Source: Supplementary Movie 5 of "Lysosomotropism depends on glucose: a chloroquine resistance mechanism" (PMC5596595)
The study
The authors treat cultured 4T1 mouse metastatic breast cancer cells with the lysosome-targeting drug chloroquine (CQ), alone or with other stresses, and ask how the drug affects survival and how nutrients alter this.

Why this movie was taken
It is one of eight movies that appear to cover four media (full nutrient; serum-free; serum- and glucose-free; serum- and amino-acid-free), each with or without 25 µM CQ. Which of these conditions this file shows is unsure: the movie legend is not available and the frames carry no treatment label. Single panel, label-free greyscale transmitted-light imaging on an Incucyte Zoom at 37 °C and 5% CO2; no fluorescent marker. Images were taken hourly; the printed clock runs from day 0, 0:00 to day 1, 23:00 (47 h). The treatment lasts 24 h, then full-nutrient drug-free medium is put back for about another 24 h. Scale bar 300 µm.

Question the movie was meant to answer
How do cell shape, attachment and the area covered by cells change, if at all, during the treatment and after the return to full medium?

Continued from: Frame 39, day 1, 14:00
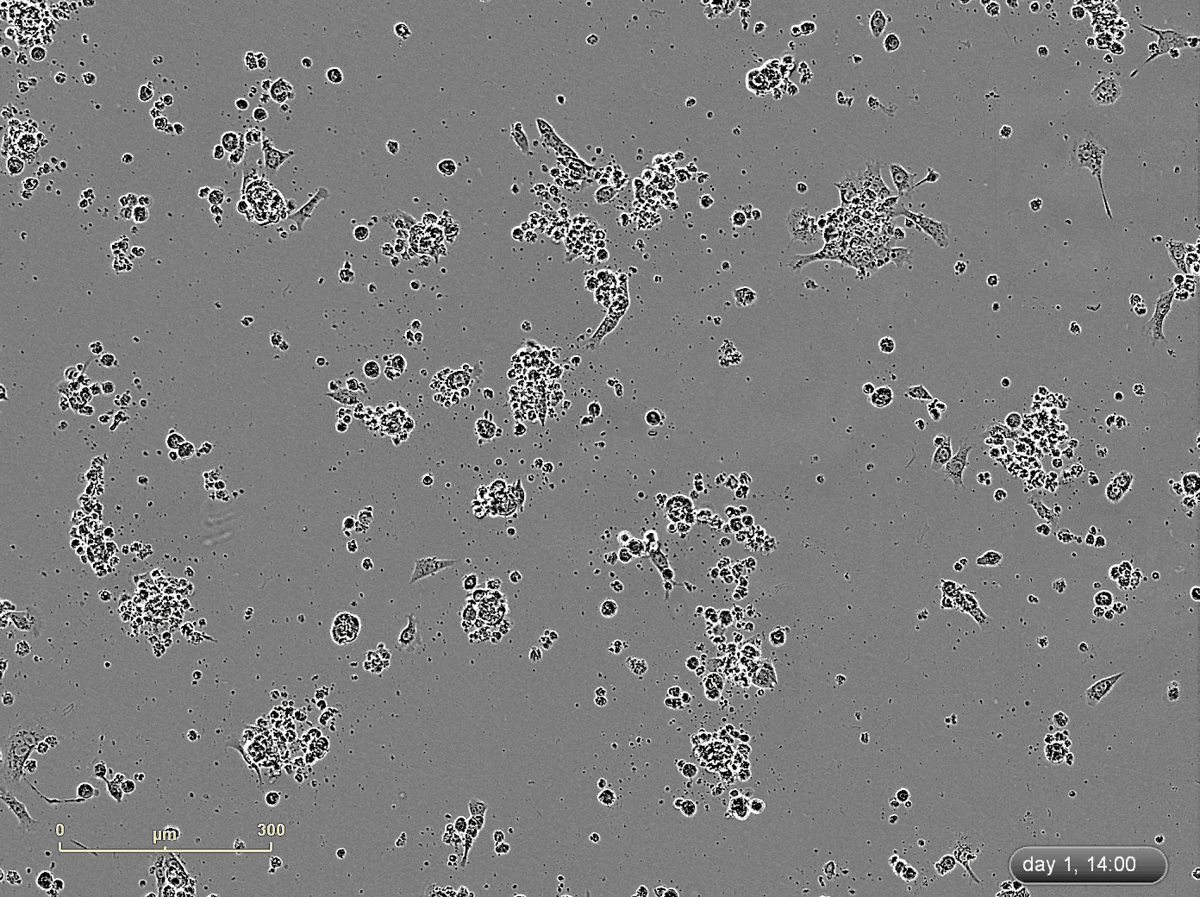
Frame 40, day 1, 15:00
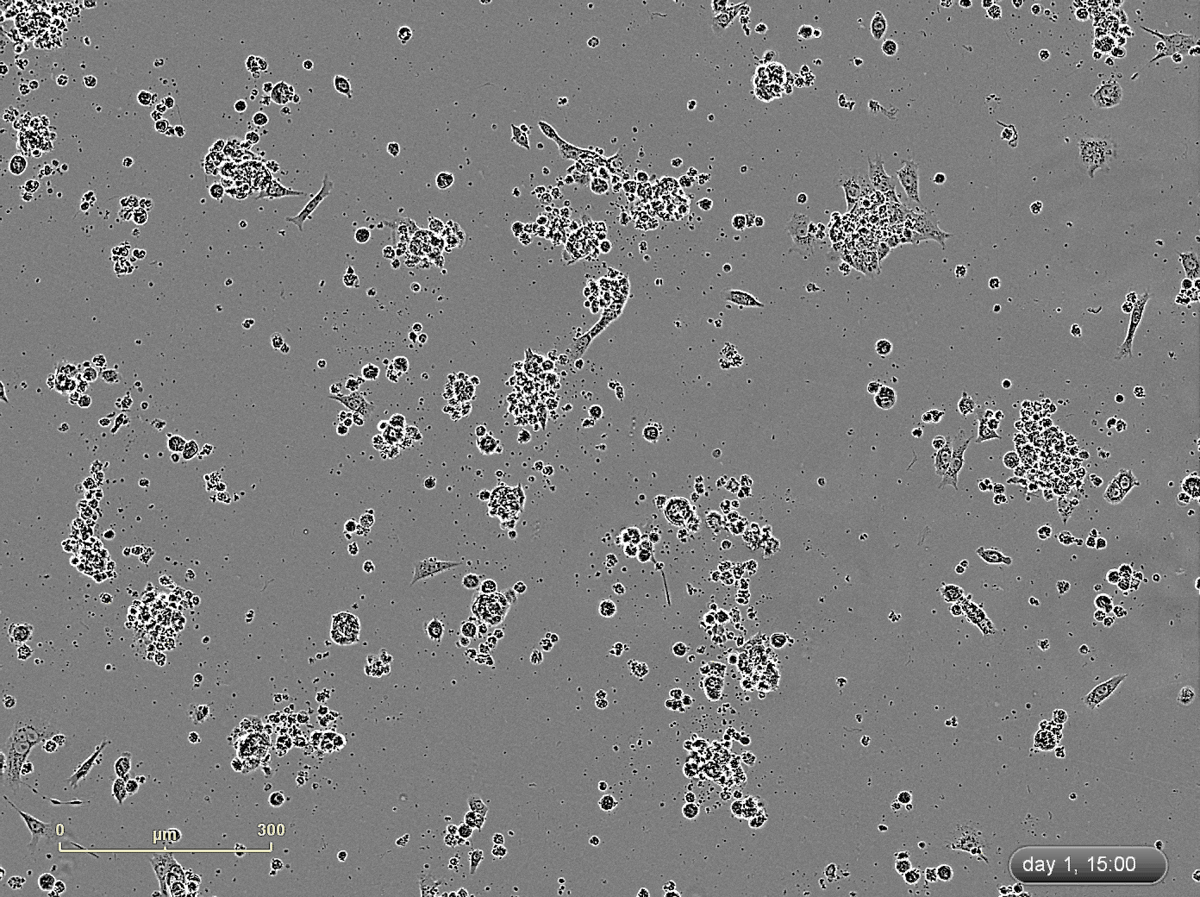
Adhesion and contraction still trade off quickly in the surviving cells, and rounding again proves reversible. Below and to the right of the upper central clumps, the cell that had a tapering tail and rounded into a lumpy body at 14:00 is replaced in place by a flattened spindle with a visible nucleus. It probably re-spread within the hour, and since it was spread before, lumpy texture alone does not mean apoptosis. Farther right, the broad-ended cell withdraws its thin tail and stays flat, which supports my reading that its rear adhesions were the last to release. The cell at the right margin leaves its group as a free spindle, and the upper-left one separates from its clump.

Contraction wins elsewhere. Near the centre, an elongated cell collapses into its round neighbours and leaves a long, straight thread, probably a retraction fibre still anchored to the plastic. The small angular cell beside the lower-central clump apparently rounds up. The spindle-rich clump right of the upper centre broadens its upper cells but withdraws its long lower-left process.

Most clumps remain beaded, net coverage barely changes, and division and treatment remain unproven.

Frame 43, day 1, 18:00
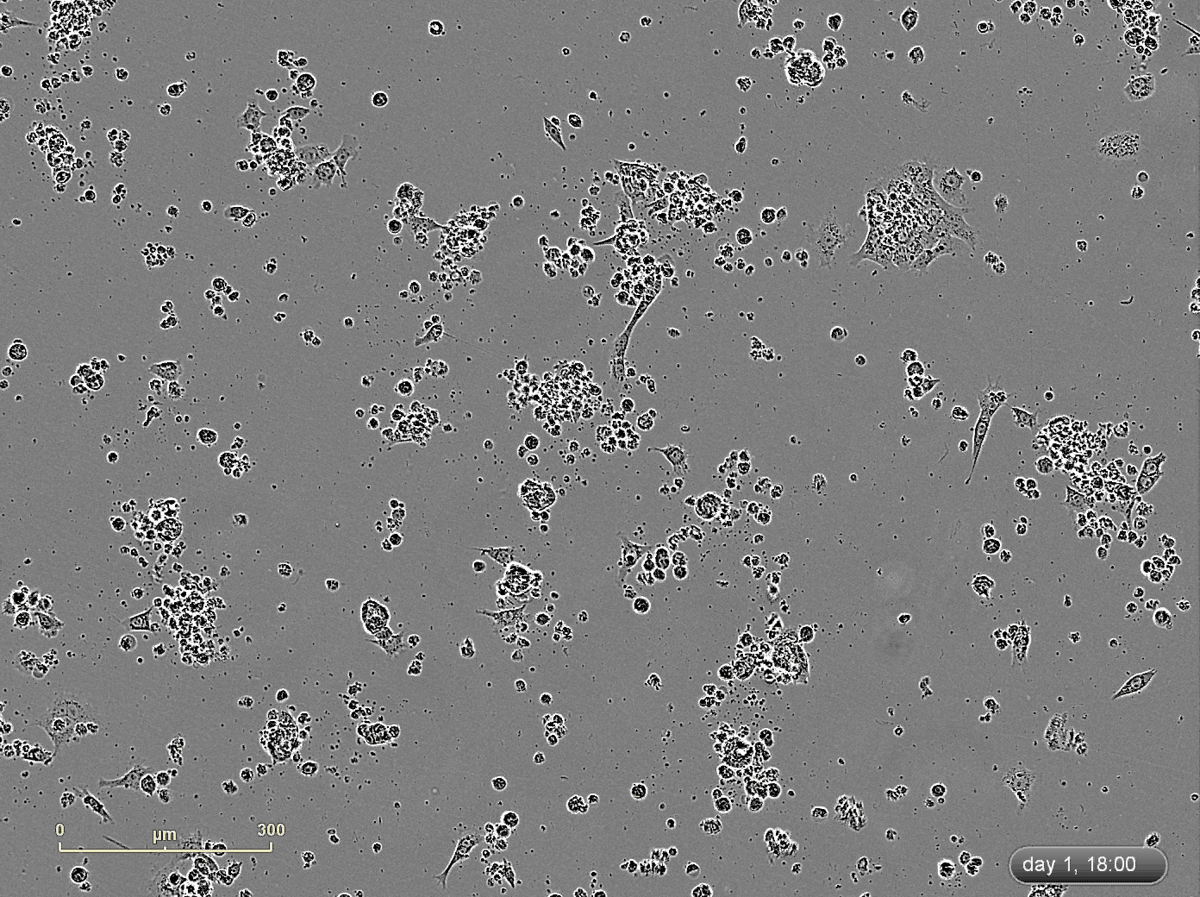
The surviving cells now re-spread more than they retract, and several contractions noted at 15:00 prove temporary. Near the centre, a flat cell emerges from the round group by 16:00 beside the anchored thread. The thread is no longer distinct by 17:00, and by 18:00 a spiky cell is spread there, so the collapsed cell probably recovered. Beside the lower-central clump, the rounded cell flattens again by 17:00. A lone round cell nearby puts out processes, retracts, then re-spreads, fitting repeated assembly and release of adhesions.

Recovery also becomes more collective. Cells right of the upper centre exchange separate spindles for a broad rim with concave edges, suggesting contractile tension shared through renewed contacts. Flat cells fan from the upper-left clump, apparently after the departed spindle rejoins it. This qualifies my view of recovery as mainly dispersal.

Other clumps stay beaded. Between 17:00 and 18:00 the whole field jumps by about 45 µm and many loose bodies change place; three sister fields jump alike, so the plate was moved. The lower-left group's split may owe something to this, whereas the flat rims hold. Flat area reaches about 10% of the field, a modest gain, with no clear division; treatment is unidentified.

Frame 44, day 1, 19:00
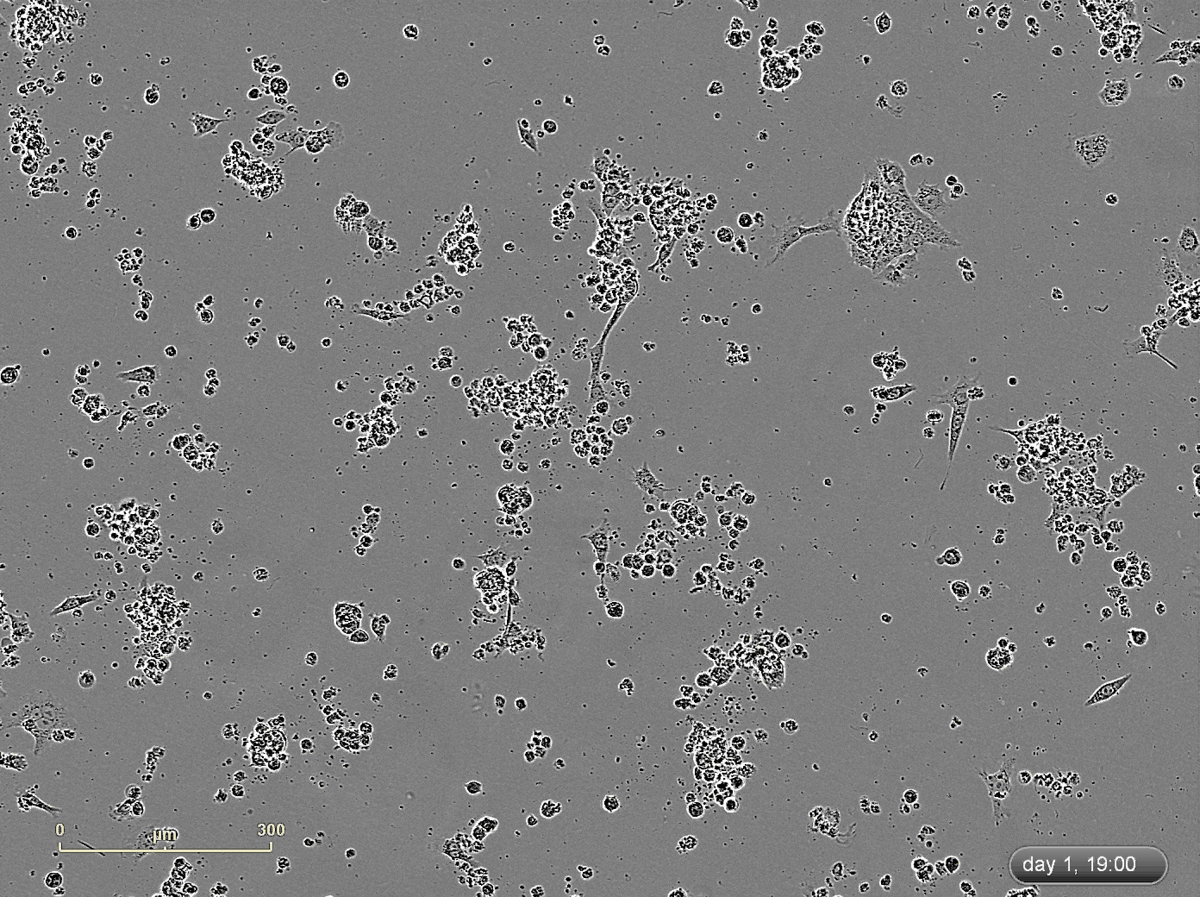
The survivors keep polarising and pulling on neighbours, but gains and losses nearly balance, so recovery is active rather than secure. Just left of the broad-rimmed island right of the upper centre, a flat, rounded cell elongates and reaches the island with a process. That supports renewed contact, though not mature junctions. The triangular cell beside the lower-left clump leaves as a free spindle, and the upper-left group loosens as an angular cell and an elongated flat group draw away from its rounded core. Collective spreading there was therefore temporary.

Below the lower-central clump, a long, thin strand now reaches the beaded group beneath it, probably stretched as a flat cell moved or retracted. Contraction prevails elsewhere: the flattened foot on the oval clump to its left becomes compact bodies, and the nucleated cell beside the right-hand clump loses its flat outline. The plate shifts again in this hour, so loose bodies may have rolled there, and they do not establish division. Most clumps stay beaded, and treatment remains unidentified.

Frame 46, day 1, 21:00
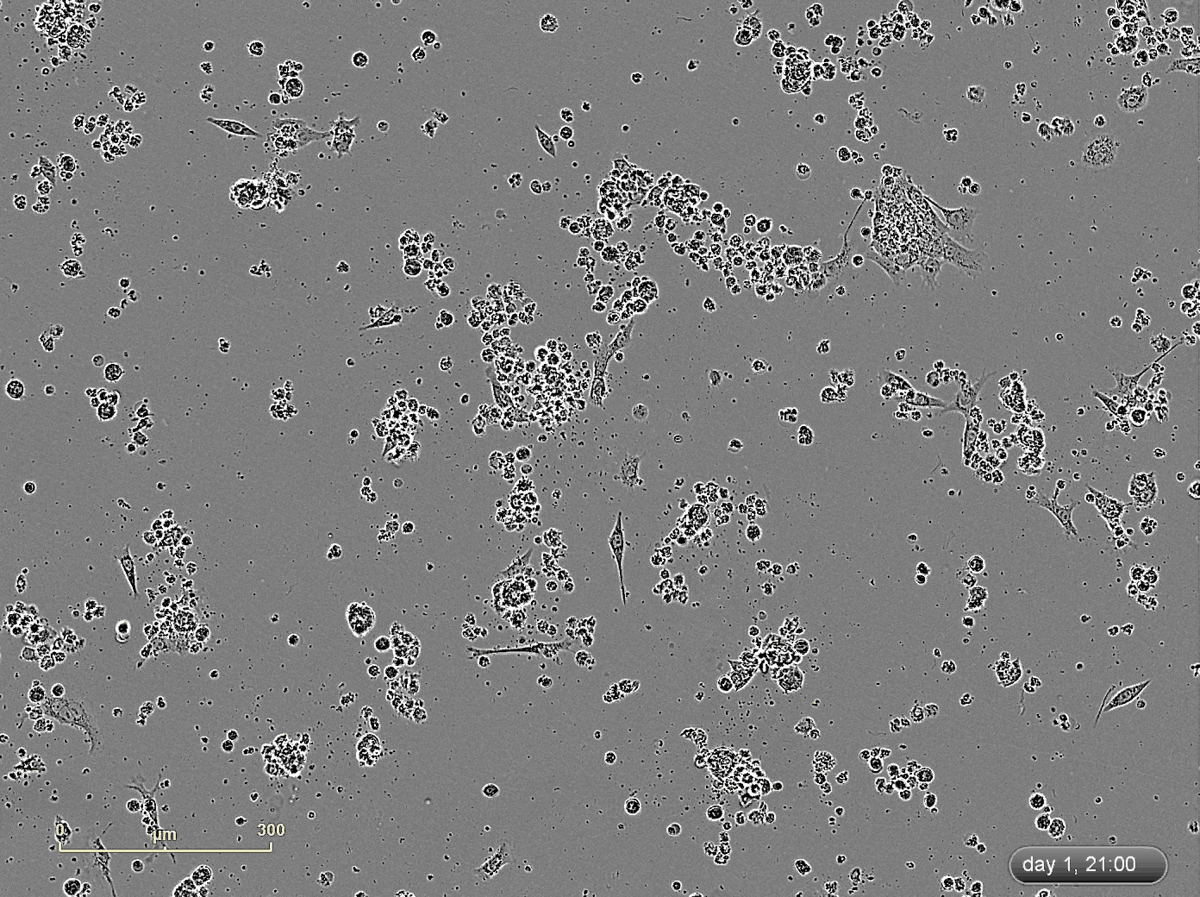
The beaded clumps prove to be mostly loose, while a minority of cells hold firm. Between 20:00 and 21:00 rounded bodies all over the field are redistributed at once. A string of beads now runs from the upper central clump to the broad-rimmed island, and the right-hand clump largely disperses or relocates, leaving angular, flat cells in its area. The field also jumps by about 30 µm in that hour, as sister fields do, so the plate was moved again and sloshing medium rolled the bodies; this is not migration.

Cells with working adhesions resist it. The broad-rimmed island keeps its pointed margins, and the spindle below the centre lengthens by 20:00, then loses the round cell at its tail but stays stretched. Below the lower-central clump, an elongated, strand-like cell lies crosswise by 20:00 and persists, so tension or turning continues.

Spread survivors remain few and no division is clear. The small rise in occupied area at 21:00 is scattered beads rather than new spreading. Loose bodies may be dead or dying, but viability and treatment remain unproven.

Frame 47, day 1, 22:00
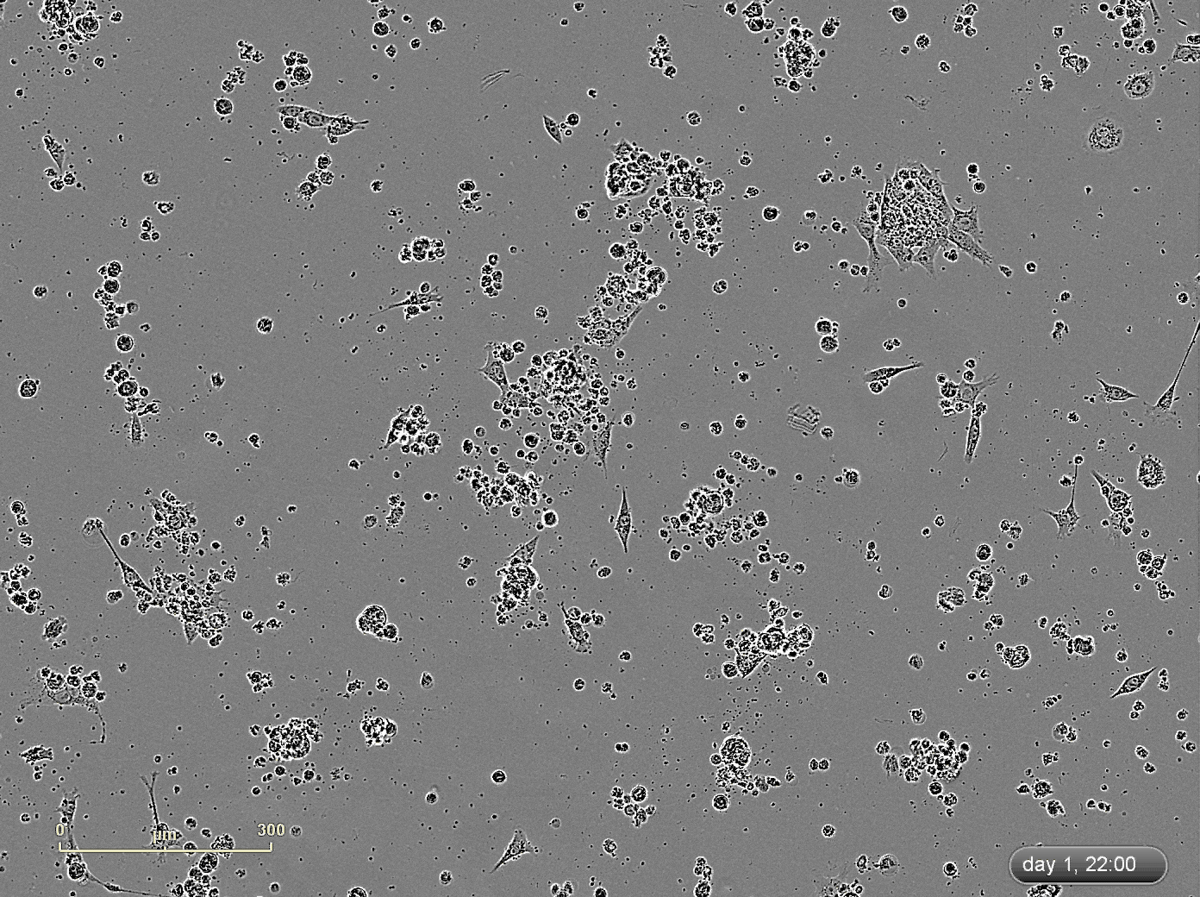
The anchored cells keep changing shape while another movement of the plate, again shared with sister fields, strips loosely held bodies from around them. The bead string leading to the broad-rimmed island is gone and the right-hand group thins to a few spindles and angular cells, yet the island holds its pointed margins. This acts as a test of adhesion, and shows that bead cover had partly hidden attached cells: a flat, nucleated cell now stands out at the left of the central clump.

The spindle below the centre withdraws its long tail and becomes a shorter, symmetrical spindle, as expected when rear adhesions release. Beside the lower-left clump, a process about 100 µm long now ends in a small rounded tip, probably from the free spindle seen there. The crosswise strand is replaced by a compact angular cell, perhaps the same cell contracted. The spiky cell near the centre is missing, either detached or moved to the flat cell now beneath the central clump.

Survivors thus remain active but sparse; neither division nor treatment is established.

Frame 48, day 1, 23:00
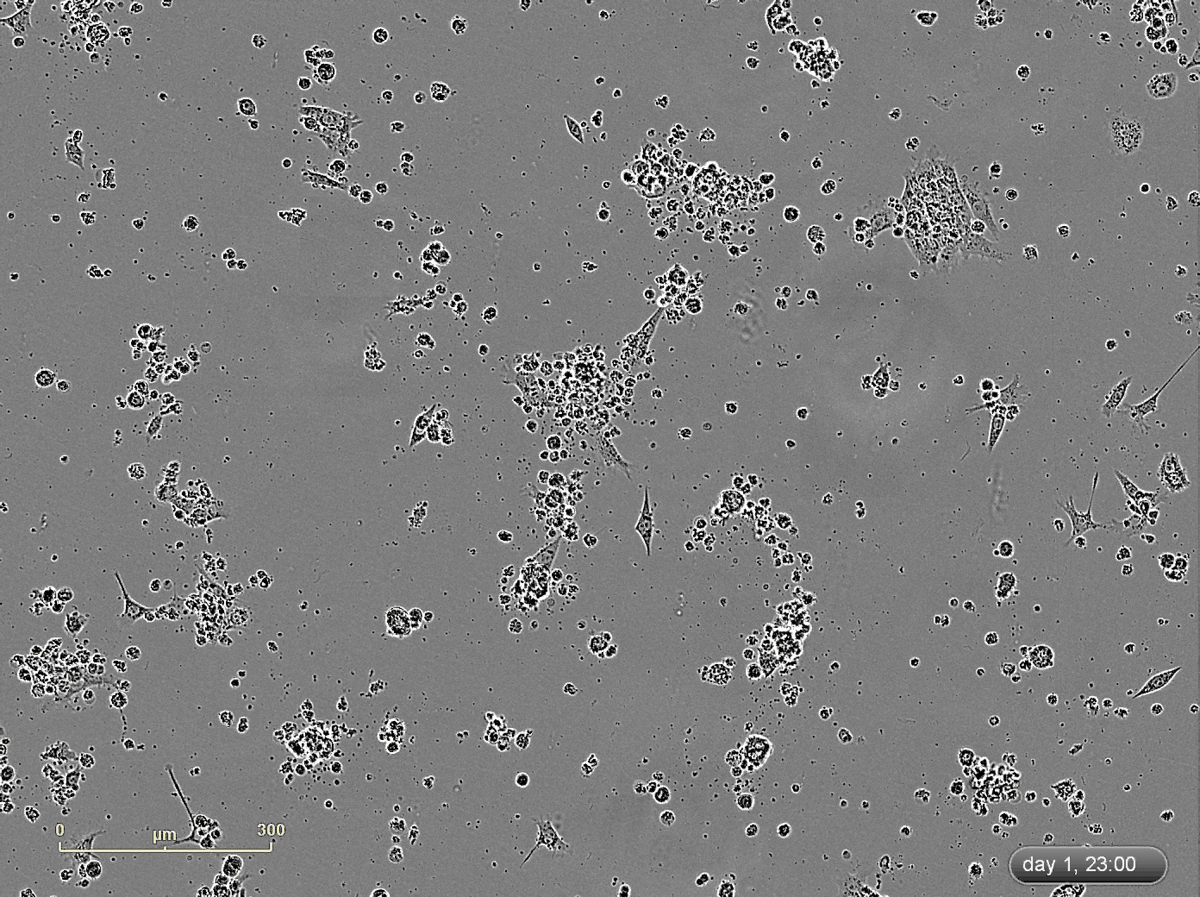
The attached survivors keep remodelling to the last hour, but 23 hours after the probable return to full medium they have not rebuilt the sheets of time zero. Above the central clump, a flat cell lengthens into a tapered one reaching the beads above it. At the right, the long-tailed cell puts out more spikes, and the upper-left flat group broadens, so actin assembly and adhesion still work. Contraction continues too: the spindle left of the right-hand pair shrinks to a compact body among beads, the broad-rimmed island's left cell withdraws its lower process, and the long process beside the lower-left clump shortens as its body becomes triangular. The spindle below the centre holds its shape.

The plate moves once more, and loose beads partly re-cover the flat cell at the left of the central clump, so visible spread area may slightly underestimate attachment. Flat area nevertheless ends near 8% of the field, about twice its low at day 1, 0:00 but well under half of the starting 20%; counting beads, cells still occupy about 27% against 31%. A minority recovered adhesion and motility, without clear division. The beads' viability remains unproven, and severe stress is evident, but nutrient loss and CQ cannot be separated here.

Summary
4T1 cells hold together as islands through cell-cell contacts and grip the plastic through adhesions tied to actin; both need energy and building material. Until about 6:00 on day 0 they spread and merged, occupying 31 to 35% of the field, then stopped gaining ground by 10:00. From about 12:00 to 16:00 contraction outweighed spreading, cell interiors turned granular, and islands split at narrow necks. Between 17:00 and day 1, 0:00 cells rounded across the field and sheets became beaded clumps amid small particles. Adhesion probably failed as stress depleted ATP or amino acids, with or without blocked lysosomal recycling; some beads were probably apoptotic.

Loose cells vanished at about day 1, 0:00, when sister fields shifted by the same distance, as a medium exchange would cause. Some islands went on beading until about 2:00, while others re-spread from 2:00 to 3:00. From 5:00 survivors crawled out, repeatedly extending and retracting; some formed a flat-rimmed island by 18:00. Movements of the plate, again shared with sister fields, rolled loose beads about at 18:00 to 19:00 and 21:00 to 23:00. At 23:00 attached survivors remained active but sparse, without clear division.

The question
The movie answers the shape, attachment and coverage question, but cannot assign the cause. Flat, spread area was about 20 to 22% of the field until day 0, 10:00, 10% at 16:00, 5% at 20:00 and 4% at day 1, 0:00. Total occupied area fell much less, from 36% to 30% by 23:00, because cells beaded in place; the exchange then took it to 25%. After the return to full medium a minority flattened or became spindles, bringing flat area to 8 to 10%, well under half the start. Two sister fields give a scale: one grew almost to confluence (27% to 95%), and another shrank mildly, then regrew to 52% after its exchange. The poor recovery here is thus not imposed by imaging or plate handling. With no condition labels or viability marker, the movie cannot show whether CQ, nutrient loss or both acted, or how many cells died.

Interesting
First, some rounded, even lumpy, cells apparently re-spread. One lost its tapering tail, became a lumpy body and was a spindle again an hour later (day 1, 12:00 to 15:00). It may have been briefly contracted, or have recovered from early apoptosis, which is known elsewhere as anastasis (PMC9166643). Confidence is moderate, since hourly frames could miss a replacement. Frequent imaging with a nuclear label, caspase reporter and membrane-integrity dye would tell.

Second, many survivors moved as single spindles, some trailing threads, rather than as sheets (day 1, 5:00 to 23:00). Low density may suffice: sparse 4T1 cells normally lower E-cadherin and move in loose, tethered groups (PMC5862898), and the line is hybrid epithelial-mesenchymal with unstable junctions (PMC11391819). Stress-induced junction loss remains possible. E-cadherin and vimentin staining, with density-matched unstressed cells, would separate these.

Third, granular interiors and island contraction preceded widespread rounding by several hours (day 0, 10:00 to 20:00). Granules could be accumulating autophagic or lysosomal vesicles, or simply thicker cells; a sister field that later regrew coarsened too, though less. Tension may speed detachment once adhesions weaken, or all may follow falling energy. The order is fairly sure, the causal link a guess. Lysosome, ATP and adhesion reporters, plus mild myosin inhibition in a labelled condition, would test it.

